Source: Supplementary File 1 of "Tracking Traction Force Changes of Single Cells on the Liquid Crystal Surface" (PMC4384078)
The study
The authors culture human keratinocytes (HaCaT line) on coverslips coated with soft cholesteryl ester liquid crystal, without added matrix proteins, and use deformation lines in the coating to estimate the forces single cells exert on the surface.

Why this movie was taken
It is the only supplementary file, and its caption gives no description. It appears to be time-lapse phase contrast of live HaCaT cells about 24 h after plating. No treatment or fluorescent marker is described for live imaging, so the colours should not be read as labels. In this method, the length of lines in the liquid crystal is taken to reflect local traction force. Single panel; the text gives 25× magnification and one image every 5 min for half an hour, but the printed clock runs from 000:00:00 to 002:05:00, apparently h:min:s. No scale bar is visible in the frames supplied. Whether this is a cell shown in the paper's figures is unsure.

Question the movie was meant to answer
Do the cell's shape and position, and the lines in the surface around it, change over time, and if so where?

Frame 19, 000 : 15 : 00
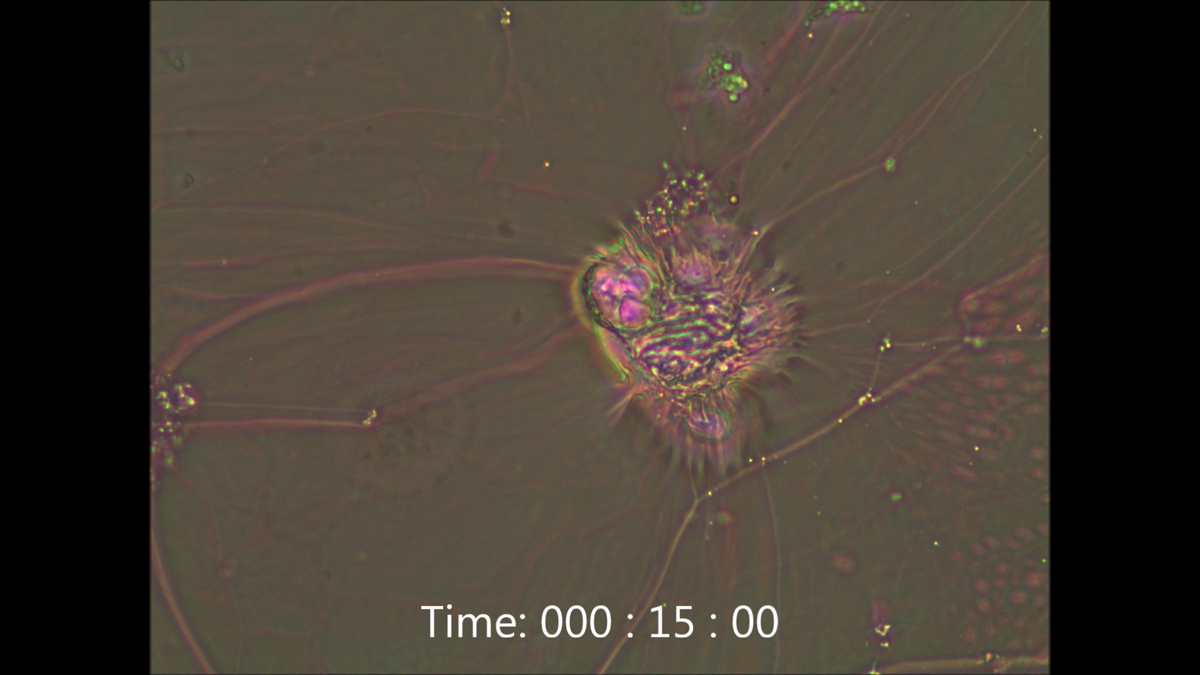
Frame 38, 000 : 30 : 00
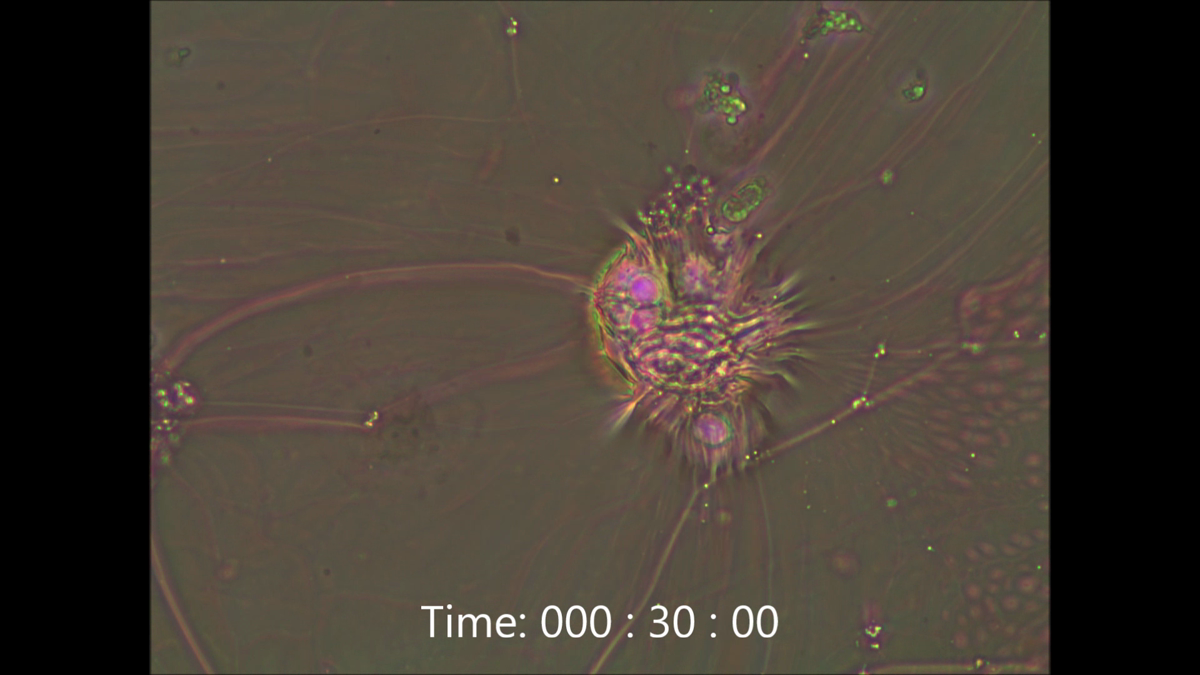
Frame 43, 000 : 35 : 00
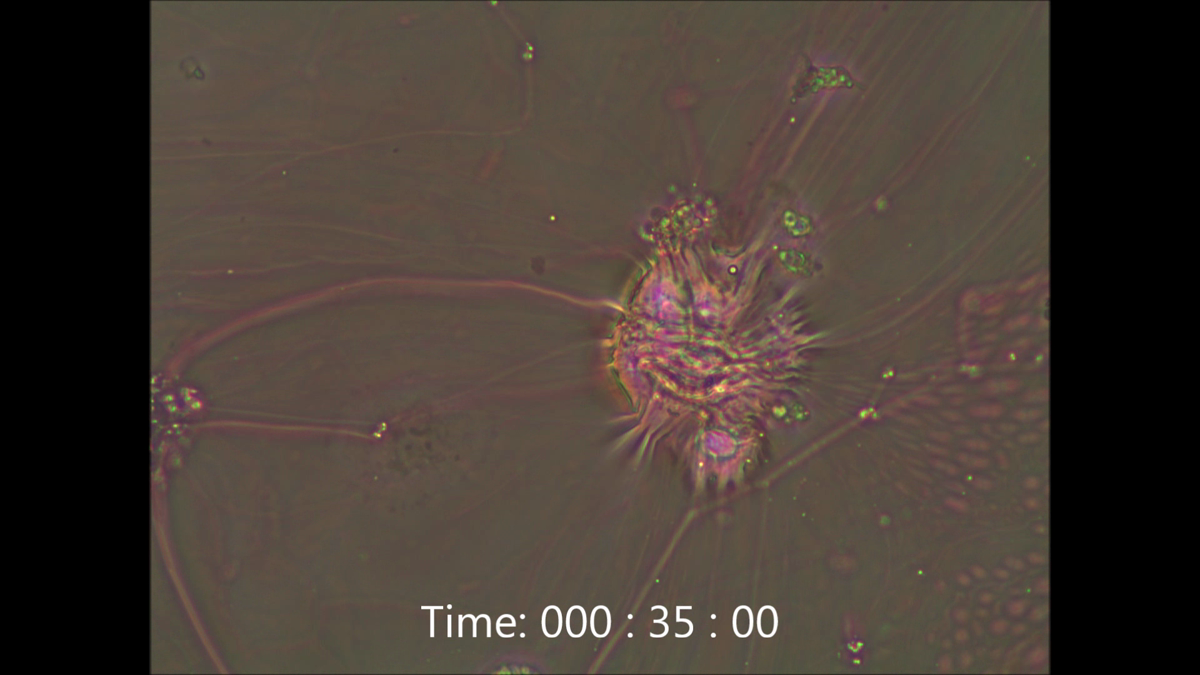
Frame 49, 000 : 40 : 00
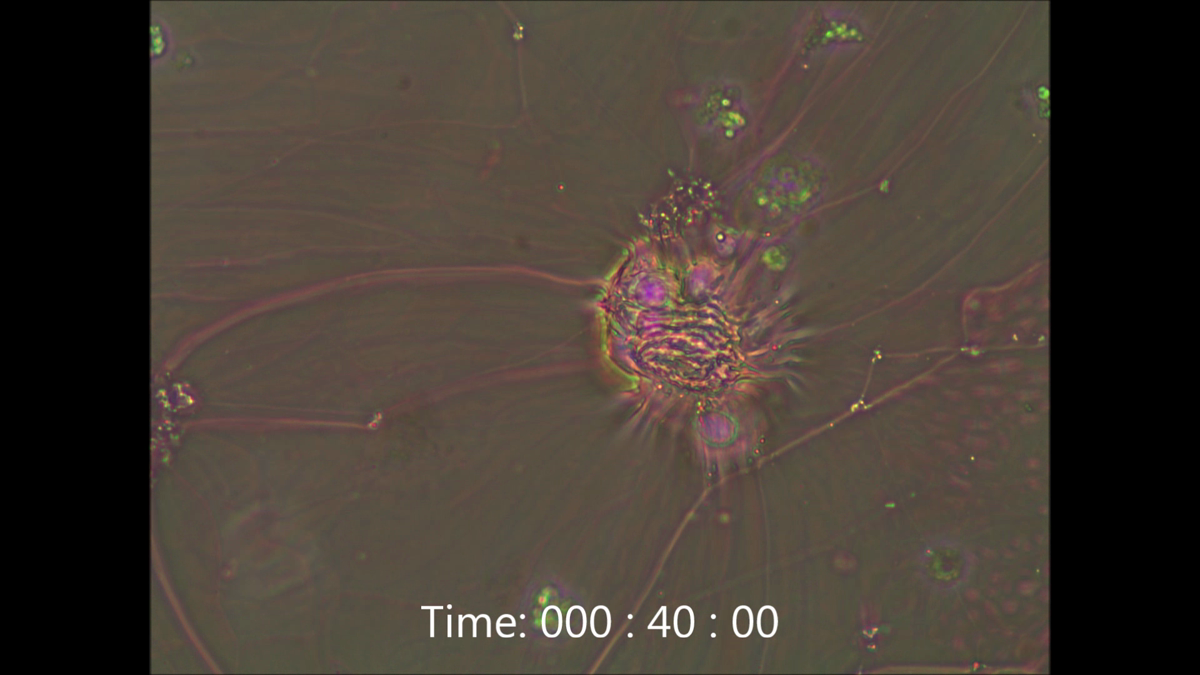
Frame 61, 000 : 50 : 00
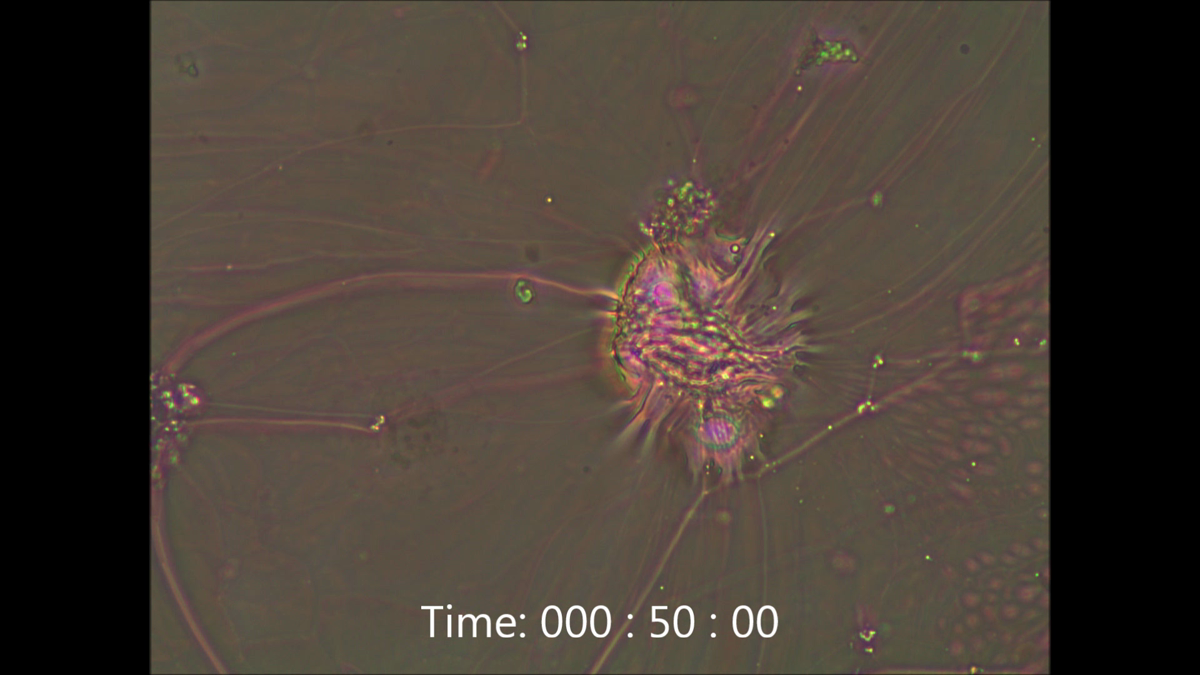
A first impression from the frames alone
A dark-ringed particle is reeled in from outside, reaches the margin and ends inside the group outline. Seen: a dark-ringed particle lies clear of the group at 0:10 and moves toward it quickly, slowing by 0:25-0:30 as it meets the upper margin. Another particle a short distance away barely follows. A concave edge forms around it by about 1:10, and by 2:05 it lies in the cleft between the small lobe and the main body, deeper relative to the granular cluster. Known: cells can carry attached particles rearward on actin flow, and keratinocytes can take up particles. Inference: the bulk film is unlikely to carry it on the first leg. A thin, barely visible lamella or retraction fibre may have captured it, with later burial or uptake. Settling and rolling of a loose particle could explain the first approach but less easily the later inward passage.

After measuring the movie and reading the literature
Loose speck lands at cell margin, moves inward
In one movie, one bright speck of unknown origin arrives beside a group of skin cells, stops at their edge and ends further inside the outline, but a second loose clump that lodged at the edge stayed there, and the movie cannot show whether the cells pulled the speck in, spread over it or swallowed it.

What cannot be tested comes first. Nothing in this movie shows what pulls on the particle, whether it is attached, or whether it ends inside, on top of or beneath the cells. There is one movie, one such particle and one still every five minutes.

The event itself is there. A bright, dark-ringed particle is absent at 0:05, clear of the cells at 0:10 and at the margin by 0:20-0:25. The clock needs repair before any of this makes sense: the 0:35 still is the 1:05 still repeated, and the 0:00 still, which already shows the particle inside the lobe, fits only near 0:55-1:00.

On the first step the particle moved 39 px after drift correction while a neighbouring dot and the granular cluster moved about 2 px, so the film did not carry it then. By 0:20-0:30 the film above right was moving 4-9 px per step, comparable in size to the particle's slowing steps though not in direction. The particle slid sideways on contact, and a faint tag beside it changed side. I infer a loose fragment that rolled or settled in. A thin unseen protrusion remains possible.

The inward leg is modest. Of 83 px between 0:40 and 2:05, 47 px is field drift; 36 px remain, or 22 px against the cluster, with an error of roughly 10 px. Depth below the lobe edge rose from 24 px at 1:10 to 47 px at 2:05; the same measure failed earlier. Carriage on the lobe or spreading of the lobe past the particle would both do this. Film motion may help: another dot travels toward the group at about 1.8 px/min, faster than the particle at that time.

A comparison made on re-checking counts against a general drawing-in. A green pair of debris lodged at the lower-right margin at 0:45 and was still in its notch at 2:05. Thus 1 of 2 lodged loose objects went inward. The late orange look is no sign of burial, because it occurs before contact.

The source paper does not report the particle in its text or in Figures 1-5. The nearest work I opened follows virus-like particles carried inward on HaCaT protrusions at about 2 µm/min; bead transport on lamellipodia and bead uptake by keratinocytes are also known. What is left is a single uncalibrated instance of ordinary debris handling, plus a useful warning that the movie's stills are not in true order.

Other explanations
1. Capture by an unseen lamella or retraction fibre, then actin-driven carriage (about 20%). For: cell-directed, decelerating, far faster than N1 and the cluster. If the group is 60-80 µm wide (a guess), 7.8 px/min is about 2-2.7 µm/min, within the published range for HaCaT protrusions. Against: no protrusion resolved between particle and cells; few intervals; the second lodged object was not drawn in.

2. Film motion (first leg about 5%; contributor to later steps about 15%). For: film above right moves 4-9 px per step at 0:20-0:30, in the range of the particle's 12-13 and 7 px steps then, though mostly downward while the particle goes mostly left. The lane dot moves (-34,+95) px drift-corrected over 1:10-2:05, about 1.8 px/min toward the group, and a green clump descends the same sector. So neighbouring material does move inward faster than the particle on its late leg. Against, for 0:10-0:15: 39 px for the particle, against 3-7 px for well-matched film patches.

3. Engulfment as end state (about 12%, overlaps the others). For: ends about 40-47 px below the edge; keratinocytes can take up beads. Against: no image sign separates inside from on top or beneath; the colour change precedes contact too.

4. Drift or splicing alone: rejected as the whole cause (36 px remain), though drift supplies over half of the later displacement.

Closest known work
Nearest: PMC2518865 (opened). Virus-like particles ride actin-rich protrusions toward the cell body, also in HaCaT cells at 2±1 µm/min. Same cell line and inward direction; differs in 55 nm labelled particles, fast imaging and inhibitors. Left as new: only one unlabelled speck at a group's edge on liquid crystal, with no mechanism shown.
PMC5299216 (opened): beads placed on Swiss 3T3 lamellipodia move rearward at 46.6±23.3 nm/s, not significantly different from actin. Same idea at micrometre scale; different cell and an optical trap.
PMC6193413 (opened): HaCaT and primary keratinocytes take up 0.5-1 µm latex beads. Uptake known; no arrival track, no liquid crystal.
PMC4384078 (source paper, opened): same substrate, particle not discussed.

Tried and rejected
Whole-field box registration gave false zeros because the boxes took in the black side bars (bars confirmed); replaced by tracked landmarks. Template tracks of the left cluster, first left-bar point, N2 and the tiny dot by the cluster failed or looked unreliable; not used. The automatic edge measure is unusable before about 1:05. Film patches with match scores below about 0.6 were ignored. The landmarks do not move identically (y drift 42-62 px over 0:40-2:05), so net displacements carry an error of roughly 10 px. Colour or ring change as a sign of engulfment rejected. Towing along the visible film line rejected by eye. The debris count is a crude colour threshold.

